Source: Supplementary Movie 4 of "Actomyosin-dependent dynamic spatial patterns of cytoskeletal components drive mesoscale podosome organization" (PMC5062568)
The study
The authors film fluorescently tagged cytoskeletal proteins in podosomes of immature human dendritic cells, grown from blood monocytes, and use image analysis to ask whether and how the podosomes of one cluster are connected. Podosomes are small adhesive structures at the cell's underside: a dense F-actin core surrounded by integrins and adaptor proteins such as vinculin and talin. They are typically grouped in large clusters.

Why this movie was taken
It is part of the basic description of untreated cells, alongside a similar movie of F-actin. The cell expresses vinculin-GFP (shown in grey, brighter where there is more vinculin) and sits in a glass-bottom dish at 37°C; actin is not labelled here. Single panel, confocal, one frame every 15 s; the printed clock runs from 0 to 43 min. According to the methods, movies of this type are shown as a moving average of three frames to suppress noise. Scale bar 10 µm.

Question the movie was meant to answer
How does the vinculin signal in a podosome cluster behave over time, at individual podosomes and across the cluster?

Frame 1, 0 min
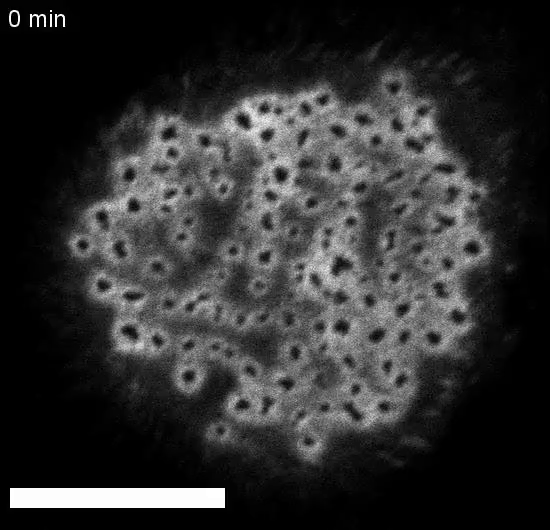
This dendritic cell holds its substrate through more than a hundred podosomes gathered into one cluster about 20 µm across. In each, Arp2/3-nucleated actin polymerises into a core that pushes on the substrate. Two filament sets are known from other work: low-lying, vinculin-bound ones run from the core to the surrounding integrins, and higher, myosin IIA-crosslinked ones span from one podosome to the next [PMC6858452]. Vinculin-GFP therefore reports the adhesive ring and its ventral filaments, not the myosin-bearing links; the unlabelled core appears as the hole it leaves, mostly 0.4–0.6 µm wide and up to about 1 µm. The movie asks whether each ring's vinculin content is steady or fluctuates, and whether neighbours change together, as mechanically linked podosomes might.

At the start the cluster is mature but uneven. Many rings merge into a continuous vinculin-rich field, especially among crowded podosomes, whereas sparser interior patches hold little vinculin and few cores, perhaps where podosomes have recently dissolved or not yet formed. Large cores sit within strong rings, while small, shallow holes with faint rings could be young or declining podosomes; elongated or lobed holes may be cores dividing or fusing. A single frame cannot settle either. Outside the cluster, faint short streaks, many roughly radial, are probably small focal-adhesion-like contacts near the cell edge, so most of the visible adhesive vinculin is in podosomes.

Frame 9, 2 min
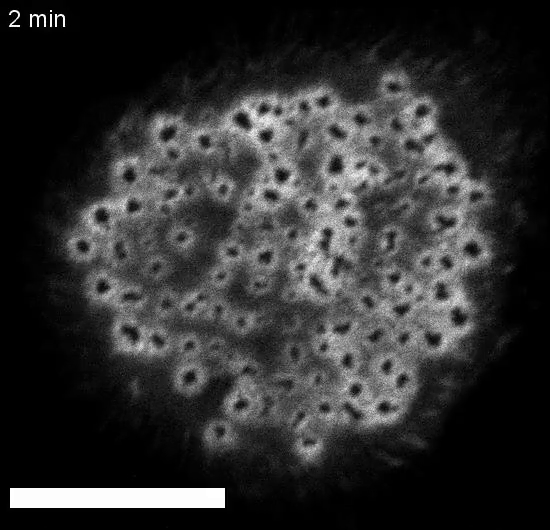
The cluster keeps its outline while remodelling its interior, and vinculin is being redistributed regionally. Toward the cluster's lower middle, several neighbouring podosomes lose core and ring together, vinculin there falls by about a fifth and the sparse zone widens, supporting the idea that such patches can form by podosome dissolution. The left interior dims as well, by about a tenth, while the right margin gains a little. One well-defined podosome near the centre fades over about a minute, so core disassembly and vinculin release are closely coupled at this resolution.

Meanwhile, vinculin intensifies around a central group whose cores change shape: two small ones enlarge and nearly join, another elongates, and the large lobed core shrinks and becomes irregular. Small cores also become distinct within a newly vinculin-rich patch nearer the upper edge. Most edge podosomes persist in place, and one outlying podosome at the lower left strengthens its ring.

Opposite local changes argue against simple bleaching. Neighbours probably share tension or actin regulators, but vinculin alone cannot distinguish these.

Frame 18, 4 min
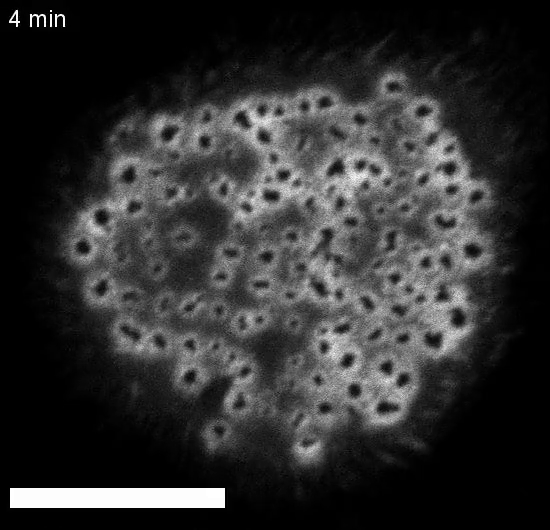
The vinculin-rich domain shifts within a largely fixed cluster, so local adhesion is fluctuating over minutes. The widest change is on the left: vinculin across the left interior reaches about three quarters of its starting level, while the right margin stays high. The central group that had gained vinculin now loses it: one core there shrinks almost to nothing, while its neighbour stretches into a tapering streak, perhaps disassembling or being pulled. A little nearer the upper edge, vinculin stays high or rises around a trio whose two slit-like cores become compact and distinct, consistent with actin growth and ring reinforcement together.

Turnover runs both ways. In the sparse patch right of centre, small ringed cores emerge, showing that such zones can be repopulated; another podosome appears at the upper-left edge. The lower-middle gap deepens as more podosomes vanish, although small ones form along its upper border. In the left interior, an isolated podosome's core becomes shallow while a dim ring remains, so core and ring need not disappear simultaneously.

Neighbours often change together, but not cluster-wide. Shared tension or local actin regulation could explain this.

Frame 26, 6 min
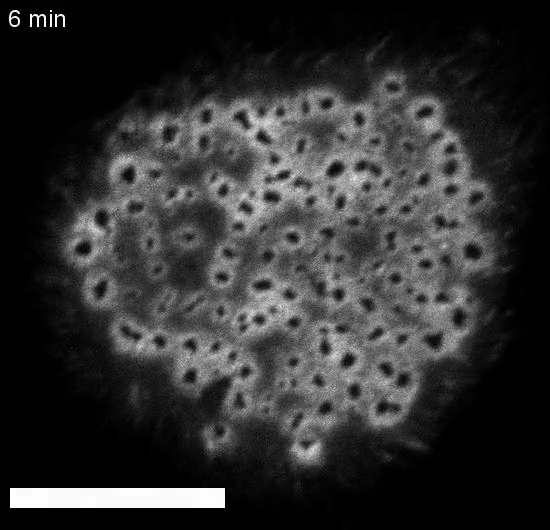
The lower central cluster is rebuilding adhesions where podosomes had been thinning, so local loss can reverse within minutes. Along the upper border of the lower-middle gap, vinculin rises around several podosomes as their cores enlarge, and within the gap's right side a faint podosome gains a distinct core and ring. Core actin and adhesive linkage probably grow together here. The gap narrows but does not close.

Just above, the tapering core breaks down gradually, leaving one compact core and small remnants; the large irregular core below it shrinks while its neighbour becomes rounder and darker. Actin or its regulators may be redistributed between them, but independent turnover would look similar. Near the right and lower-right edges, two elongated cores each resolve into two, suggesting fission inside a shared vinculin field.

The isolated left podosome regains a distinct core within its persistent ring, so its earlier fading was a fluctuation rather than terminal disassembly. Vinculin also becomes more evenly spread across the right half as brighter patches weaken.

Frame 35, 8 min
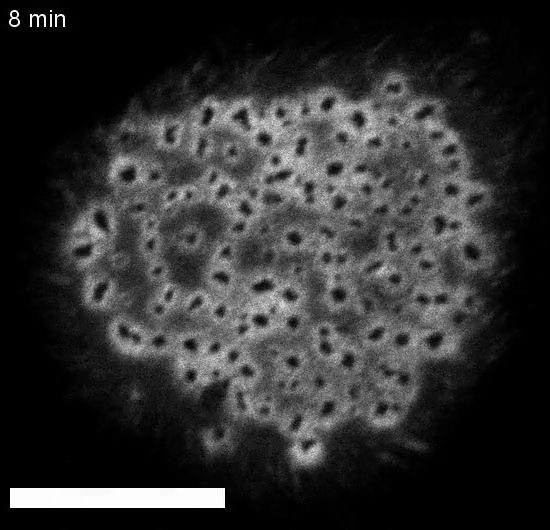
The cluster keeps its borders while podosomes turn over inside it, and core loss does not always leave the same vinculin landscape. Just left of the central podosome, one core fades gradually as vinculin around it falls, opening a new sparse patch within about two minutes. This directly supports dissolution as one origin of such patches. In the lower right, by contrast, several neighbouring cores shrink or fade while a diffuse vinculin field remains, so adhesive material may linger after actin declines, or be shared with surviving podosomes.

Growth continues elsewhere. In the lower left interior, one streak-like core resolves into two and another becomes compact as vinculin strengthens around them; near the upper edge, several small cores enlarge and sharpen. In the upper centre, one core dwindles while the two just above it join into an elongated streak, possibly fusion. Such regional mixtures fit local control of actin assembly or tension, though vinculin cannot separate them.

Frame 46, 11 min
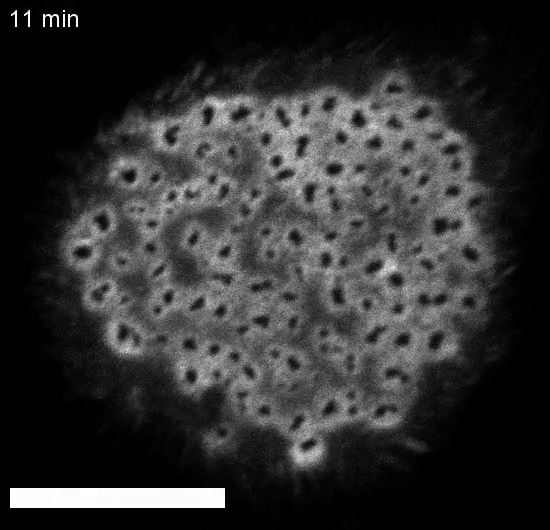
The cluster renews its interior while its edge podosomes mostly hold their positions. The sparse patch that opened left of the central podosome is already being repopulated: two small cores emerge one after the other, each gaining a faint ring, so a site can lose and regain podosomes within a few minutes. Further left, the isolated podosome enlarges its core as its ring strengthens, and several small cores grow in the upper right.

Just below the centre, the opposite happens: the vinculin-rich group dims gradually as its cores thin or shrink, and farther down a core pair and its neighbour fade to small remnants. Right of centre, two neighbouring cores enlarge together while vinculin concentrates between them, as expected if growing cores pull on a shared adhesive zone, although common local actin regulation could do the same. These simultaneous, opposite changes keep favouring neighbourhood-scale coordination over a cluster-wide rhythm.

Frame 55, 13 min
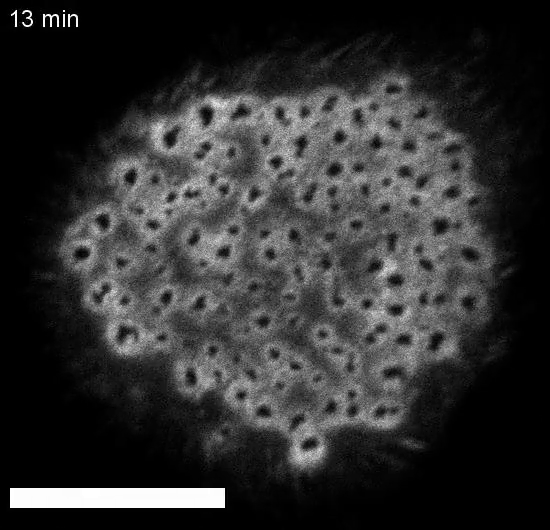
The cluster is shifting adhesion from its lower centre toward neighbouring groups while its footprint stays put. The loss that began just below the centre now spreads through a band of podosomes: several cores shrink to remnants, vinculin around them falls, and the elongated core there retracts to a small compact one. This is gradual, as expected if actin disassembly outpaces Arp2/3-driven assembly and the rings lose load. Toward the right, a small core disappears and a new sparse patch opens.

Left of the centre, a third core grows beside an existing pair and vinculin rises among all three, while just above them a faint podosome builds a large core and strong ring. The lower of the two newcomers in the recolonised patch also enlarges, so that repopulation is lasting. Farther down, one podosome gains a clear ring as cores to its left fade.

Losses and gains each span a few neighbours, which fits mechanical coupling or local actin regulation. Freed vinculin could be reused nearby, but transfer isn't visible here.

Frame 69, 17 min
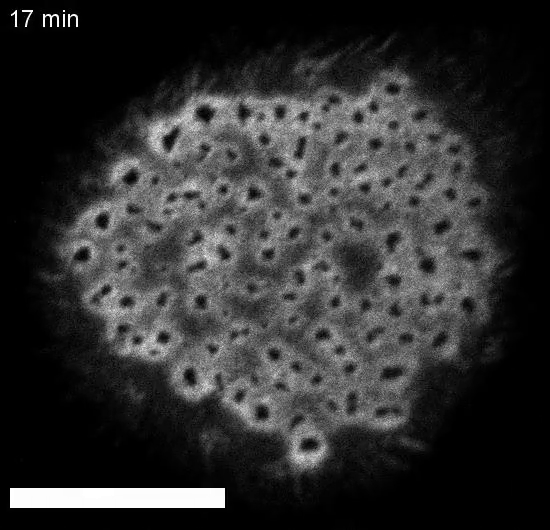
The cluster deepens its sparse patch right of centre into a podosome-free gap about 2 µm wide. The core at its right border disappears within about a minute, while vinculin there keeps falling over the next one or two, as expected if adhesion complexes unload and disperse after core actin is lost. Two podosomes beyond that border then enlarge their cores. They may take over load or freed actin, though independent growth would look similar.

The border is not exempt. At the lower-left edge, the large irregular core breaks into smaller cores within a shared vinculin zone while a neighbour enlarges; the two-lobed core above it stays joined, its outer lobe thinning. Just outside the lower edge on the left, an outlying podosome present since the start all but loses its core, and its ring fades to diffuse vinculin. Separation from the main field may leave it less supported, but one case cannot show that.

In the interior, one lower-central core shrinks steadily to a trace while a small pair emerges to its left. Left of the centre, a faint core grows into a slit amid strong vinculin, yet the area farther left thins. Coordination therefore still appears local.

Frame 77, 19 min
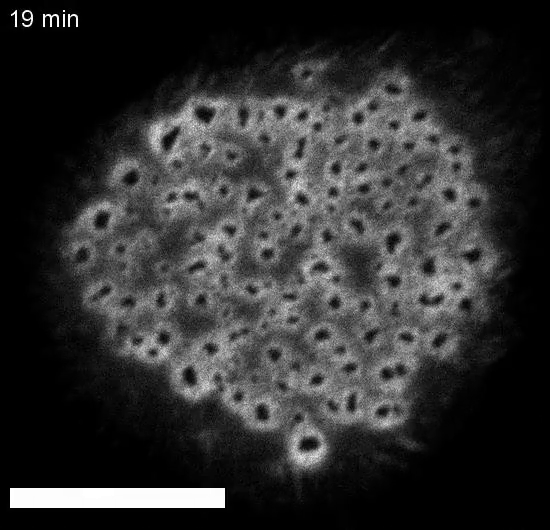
The cell extends its podosome adhesion beyond the main cluster. Just outside the upper edge, vinculin among the radial streaks gathers over about two minutes into a ring around a small core, so a podosome can form without an adjacent podosome field. It may draw vinculin from the streaks or from the cytosol.

Inside, the left interior loses adhesion as a neighbourhood: several cores fade gradually, vinculin falls with them and the sparse zone widens. Two podosomes on the left and lower-left edge also weaken, so the border is more stable than the interior but not exempt. To the left of the podosome-free gap, by contrast, a faint core becomes large and strongly ringed, and the gap narrows as adhesion rebuilds beside it.

Cores also rearrange. Toward the right edge, a pair joins into a curved core as surrounding vinculin brightens, while an elongated lower-right core separates into two. Actin assembly bridging or receding between cores could explain both.

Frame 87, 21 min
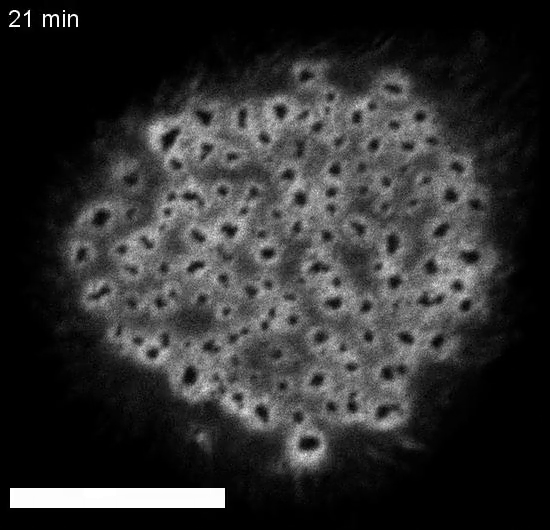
The cell rebuilds its left interior, so the neighbourhood-wide loss seen there was reversible within about two minutes. Several faint or absent podosomes develop distinct cores one by one, and vinculin fills in around and between them until the sparse zone nearly closes. New cores and the adhesive network linking them are therefore probably restored together, by renewed actin assembly or returning tension.

Loss moves elsewhere. In the lower centre, one well-ringed podosome gradually shrinks to a trace as vinculin falls around it, opening a new sparse patch. In the upper centre, the streak-like core fades late in the interval, and several upper-right cores dwindle in a dimming field. A left-edge podosome also loses much of its ring while keeping a smaller core, so ring weakening can precede complete core loss.

The outlying upper podosome persists and enlarges its core, while small podosomes appear between it and the cluster. The cluster thus seems to be extending toward it, though whether the outlier recruits them is unclear.

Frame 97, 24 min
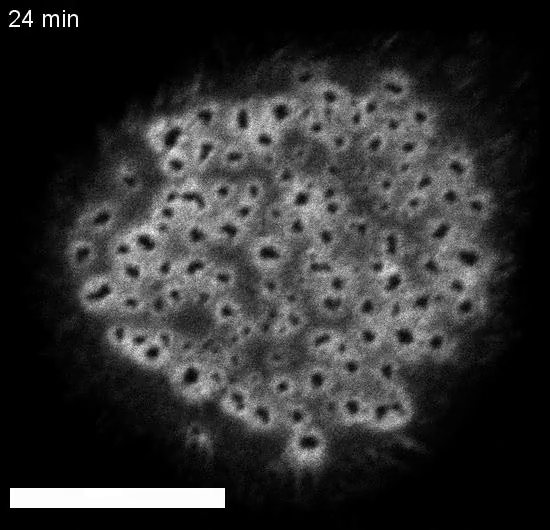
The cell pulls back its upper adhesive outpost while rebuilding one at the lower left. The outlying upper podosome loses core and ring over about two minutes, but a small one between it and the cluster builds a large core and strong ring. It may draw on freed vinculin or load, though independent growth is equally possible. The earlier extension therefore survives only as a modest bulge of the edge. Outside the lower-left edge, where the original outlier had dissolved, vinculin gathers into a faint partial ring around a small new core, about 1 µm from the old site and beside short streaks.

The left-interior recovery continues: two podosomes there enlarge early as vinculin rises around them. Left of and below the central podosome, however, a core dwindles to nothing and a vinculin-poor channel opens, while the central podosome keeps its core and strengthens its ring. Ring recruitment can thus differ sharply between neighbours. The upper-centre loss also spreads as several cores fade.

Near the right edge, the curved core retracts to one compact core. Right of centre, the podosome-free gap regains diffuse vinculin without distinct new cores, so vinculin can accumulate, perhaps on the network between podosomes, without a local core.

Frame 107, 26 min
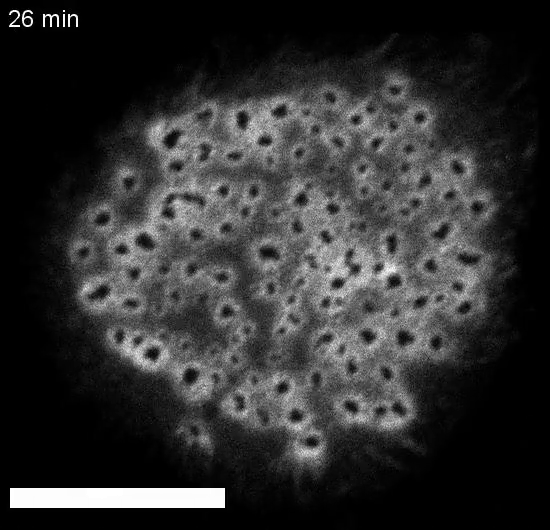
The cell concentrates adhesion just right of the central podosome, while neighbouring regions thin. Vinculin brightens there within about a minute as small cores emerge, then two of them grow distinct and an existing core below them enlarges. A slit-like core at the same site breaks into small remnants, and a broad shallow one just below resolves into two. Local actin assembly and ring loading probably rise together, although new cores could also be nucleated by actin regulators in the fragmenting ones.

Left of the centre, the vinculin-poor channel widens and several small cores fade, so part of the recent recovery is lost again. Two small podosomes repopulate the thinned upper-centre region, each gaining a ring with its core. In the upper left, a curved core extends toward its neighbours into a nearly continuous arc within shared vinculin, suggesting that actin bridges adjacent cores.

At the lower edge, two cores enlarge as two nearby ones shrink. This fits competition or load transfer, but independent turnover remains possible.

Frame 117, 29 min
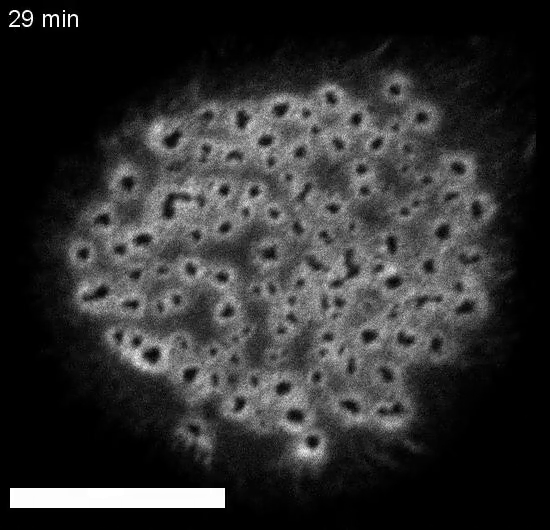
The cluster relaxes its vinculin hot spot just right of the central podosome: over about two minutes the signal there falls toward that of its surroundings, yet cores remain. Two of them join into an elongated core and a slit to their left enlarges, while the core below thins. Ring load can therefore decline without wholesale actin loss, although released talin-binding sites would look similar.

Above and to the right, small cores disappear as vinculin falls by about a fifth, opening or deepening three sparse patches, while a podosome standing among them keeps a distinct ring and core. Above the centre, one compact core stretches into a thin oblique streak as a faint neighbour builds a core and ring. The central podosome's core shrinks but its ring persists.

The upper-left arc now bridges the core below it, then its other arm thins, so this actin connection is short-lived. Pairs also join near the right and lower-right edges. In the left interior, several podosomes strengthen again, continuing its cycle of loss and recovery.

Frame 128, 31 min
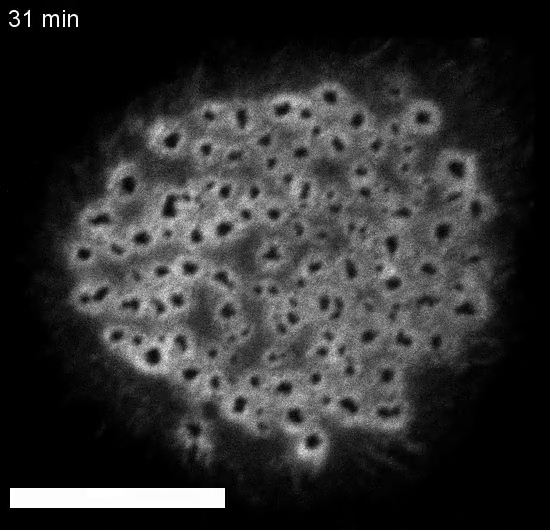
The cell now favours adhesion in the cluster's left interior while its right side weakens. Left of the centre, two neighbouring cores enlarge within about a minute and vinculin strengthens around them; lower down, a faint podosome near the lower-left edge builds a distinct core and ring. Renewed actin assembly probably loads the shared adhesive network there, extending this region's recovery.

At the upper-right edge, a podosome that has stood just outside the main field since the start loses about 40% of its ring vinculin over two minutes and its core becomes shallow, without disappearing, while its immediate neighbour keeps a strong ring. Edge podosomes are thus regulated individually. Several cores along the right border also shrink in dimming vinculin.

Bridged cores resolve: the branched core right of centre retracts to one compact oval, and the upper-left arc's remaining arm thins to remnants. Actin connections between cores thus last only minutes. In the upper right, vinculin refills the innermost of the three sparse patches, with only small cores, while the two nearer the upper edge stay open. Just right of the central podosome, cores fade and a new patch opens.

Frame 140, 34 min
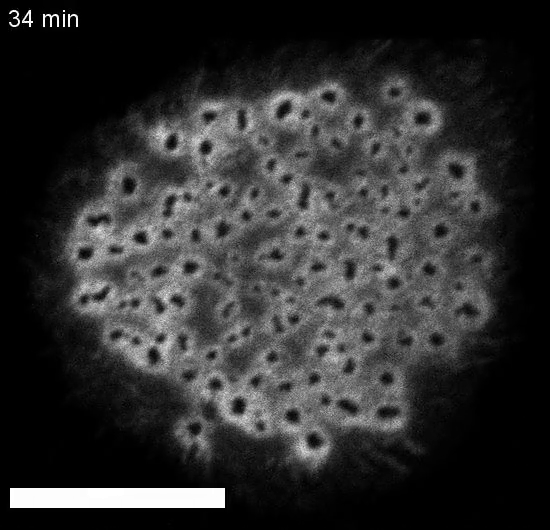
The cell shifts adhesion back toward the area right of the central podosome, so the patch that opened there at 31 min lasted only minutes. Two faint cores become compact and ringed over the second half of the interval, and the pair to their right enlarges with them, consistent with renewed local actin assembly loading a shared network. Below, two neighbouring cores extend toward each other and join into an arc, another actin bridge forming within about a minute.

Left of the central podosome, one core thins to a streak and then to traces over about two minutes, and its lower neighbour shrinks to a slit as its ring fades. Several upper-centre podosomes also weaken, opening a new sparse patch, while one at its left border strengthens core and ring.

The weakened podosome just outside the upper-right edge recovers at the same site: its ring regains about nine tenths of its earlier vinculin as its core deepens. Its dimming was therefore a fluctuation of one long-lived podosome over about five minutes, with core and ring weakening and recovering together, rather than replacement by a new one.

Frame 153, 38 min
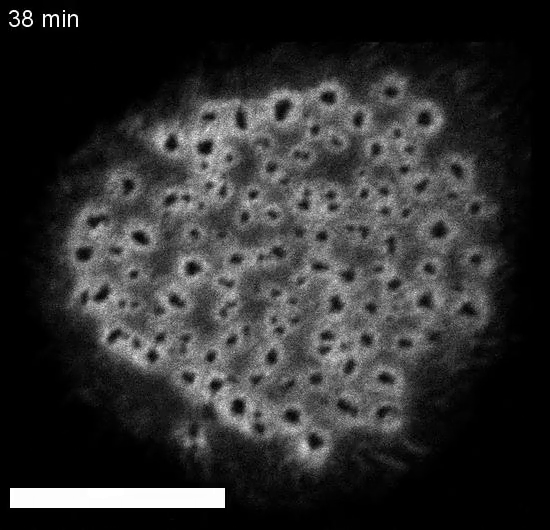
The cell thins its left-interior podosome population while individual survivors grow, so neighbours can diverge within a shared vinculin field. Left of and above the central podosome, three cores fade over two to three minutes as vinculin around them falls by about a third, yet a survivor among them becomes large and strongly ringed. It may take over load or freed actin, though independent growth would look similar.

Just left of the central podosome, a barely visible core becomes compact and ringed within about two minutes, repopulating the site of recent losses. New small podosomes also emerge in the upper-left sparse patch.

The arc formed below and right of the centre retracts by 36 min into one compact core, so that actin bridge, too, was brief. Toward the right border, one core enlarges with its ring while its lower neighbour fades.

The lower-left outlying podosome weakens: its core narrows and becomes shallow and its ring loses about a fifth of its vinculin, breaking into uneven patches, but a core remains. The upper-right outlier holds its strength, so peripheral podosomes are also controlled individually.

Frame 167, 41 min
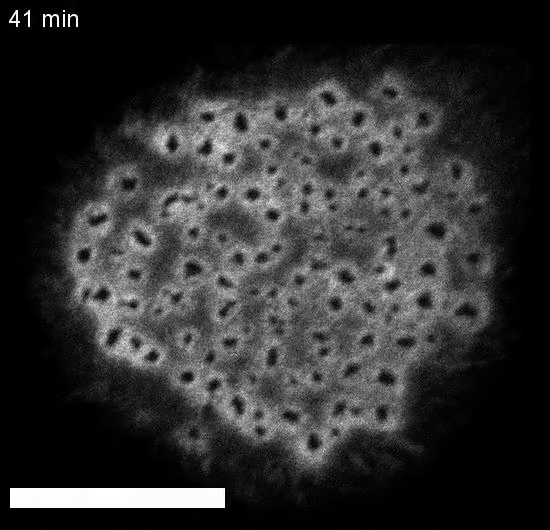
The cell deepens a sparse patch above and left of the centre while neighbouring podosomes strengthen. A compact core at its border dwindles to nothing within about two minutes and vinculin falls slightly where it stood, as podosomes bordering the patch enlarge cores and rings. That order fits local transfer of load or freed actin, though independent turnover isn't excluded. Near the centre, two adjacent cores similarly exchange prominence: the left grows as the right shrinks.

Right of centre, another core fades gradually to a trace beside a vinculin-poor zone, and a lower pair dims late in the interval. In the upper left, two cores join into an arc within shared vinculin, so actin bridging recurs where it dissolved earlier.

The large upper-edge podosome loses much of its core and ring. The upper-right outlier dims, then partly recovers. The lower-left outlier keeps a small, rounded core while its ring loses nearly another fifth of its vinculin, so core and ring are declining slowly rather than vanishing together.

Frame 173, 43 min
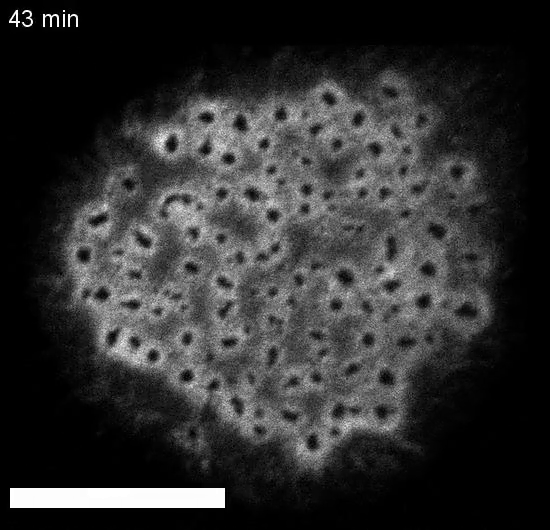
The cell ends the movie still remodelling adhesion locally. In the upper left, the joined cores consolidate within about a minute into a continuous arc around bright vinculin. In the left interior, the large, strongly ringed survivor shrinks to a small oval, and below it one core breaks into several remnants while a neighbour lower down becomes rounder and darker. Right of centre, small cores fade and the vinculin-poor zone broadens.

Near the lower edge, a trace grows into a distinct core, and farther right a core enlarges as vinculin brightens along the border, probably renewed actin assembly loading the ring. Two right-edge podosomes and one at the upper right fade. The lower-left outlier's ring dims further, while the upper-right one changes little.

Over 43 min, then, individual rings fluctuate within minutes, often with neighbours one to two micrometres away but without an evident cluster-wide rhythm, while the cluster's footprint largely persists. Mechanical coupling remains plausible but untested by vinculin alone.

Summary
This dendritic cell adheres through more than a hundred podosomes. Each couples an Arp2/3-nucleated actin core to an integrin–talin–vinculin ring. Other work separates vinculin-bound ventral filaments, which join core to ring, from higher myosin IIA-crosslinked filaments that span between podosomes [PMC6858452]. Vinculin-GFP reports the rings directly; the unlabelled cores are inferred from holes in its signal.

The cluster kept its approximate outline for 43 min while renewing its interior. By 4 min the left interior had lost about a quarter of its vinculin and the lower middle several podosomes, while the right margin gained; both regions had recovered by 11 min. The left interior thinned again at 19 min, recovered by 21 min, strengthened at 31 min and thinned by 38 min. Overall, the right third of the cluster ended dimmer than it began. Cores also appeared to divide or join, as in the upper-left arcs at 26 and 43 min. Outlying podosomes behaved individually: an upper one formed by 19 min and was gone by 24 min, a lower-left one dissolved between 11 and 19 min and re-formed about 1 µm away by 24 min, and an upper-right one lasted throughout despite losing 40% of its ring at 31 min.

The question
Rings are not steady: their vinculin typically varies about 1.6-fold and loses half its correlation in about 2.6 min. Rings and apparent cores tend to change together without a measurable lag, but imperfectly; ring level correlates clearly with hole depth (median r about 0.5, partly built in) and only weakly with hole area (about 0.2). A ring outlasted its weakened core at 4–6 min, and diffuse vinculin returned without distinct cores at 24 min.

Across the cluster, vinculin fluctuations are shared over about 1–2 µm, roughly a podosome and its nearest neighbours, and are essentially independent beyond 3–4 µm. Regions therefore rise and fall separately, without a cluster-wide rhythm. No regular period stood out: few rings showed one beyond what random drift gives. Actin in podosomes of such cells is reported to oscillate over 5–8 min, with neighbours correlated in a wave-like fashion [PMC10202956]. The neighbourhood scale seen here fits that, but no consistent travel of the vinculin-rich regions could be resolved. Vinculin alone cannot show mechanical coupling.

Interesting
First, vinculin need not pass from neighbour to neighbour. In the study's photoswitching movie, switched vinculin spreads from a small circle across the cluster within tens of seconds, much faster than these minute-scale changes. Local gains may thus reflect changing binding sites or load drawing on a shared pool. Confidence is moderate; photoswitching beside a growing hot spot would test it.

Second, edge podosomes persist while interior sites turn over: about 94% of sites within 2 µm of the border held a core in nearly every frame, against about 60% farther in. Confidence is moderate for the pattern and low for the cause. Tracking with labelled actin would test it. The lowest podosome, present throughout, holds more vinculin on its outward side, but most edge rings do not, so outward loading is not general.

Third, cores seem to join into short-lived arcs and then separate (26–31, 34–36 and 43 min), perhaps a route for exchanging actin. Confidence is low, since vinculin-free space need not be actin. Super-resolution actin imaging and photoactivation of one core could distinguish fusion from close apposition.

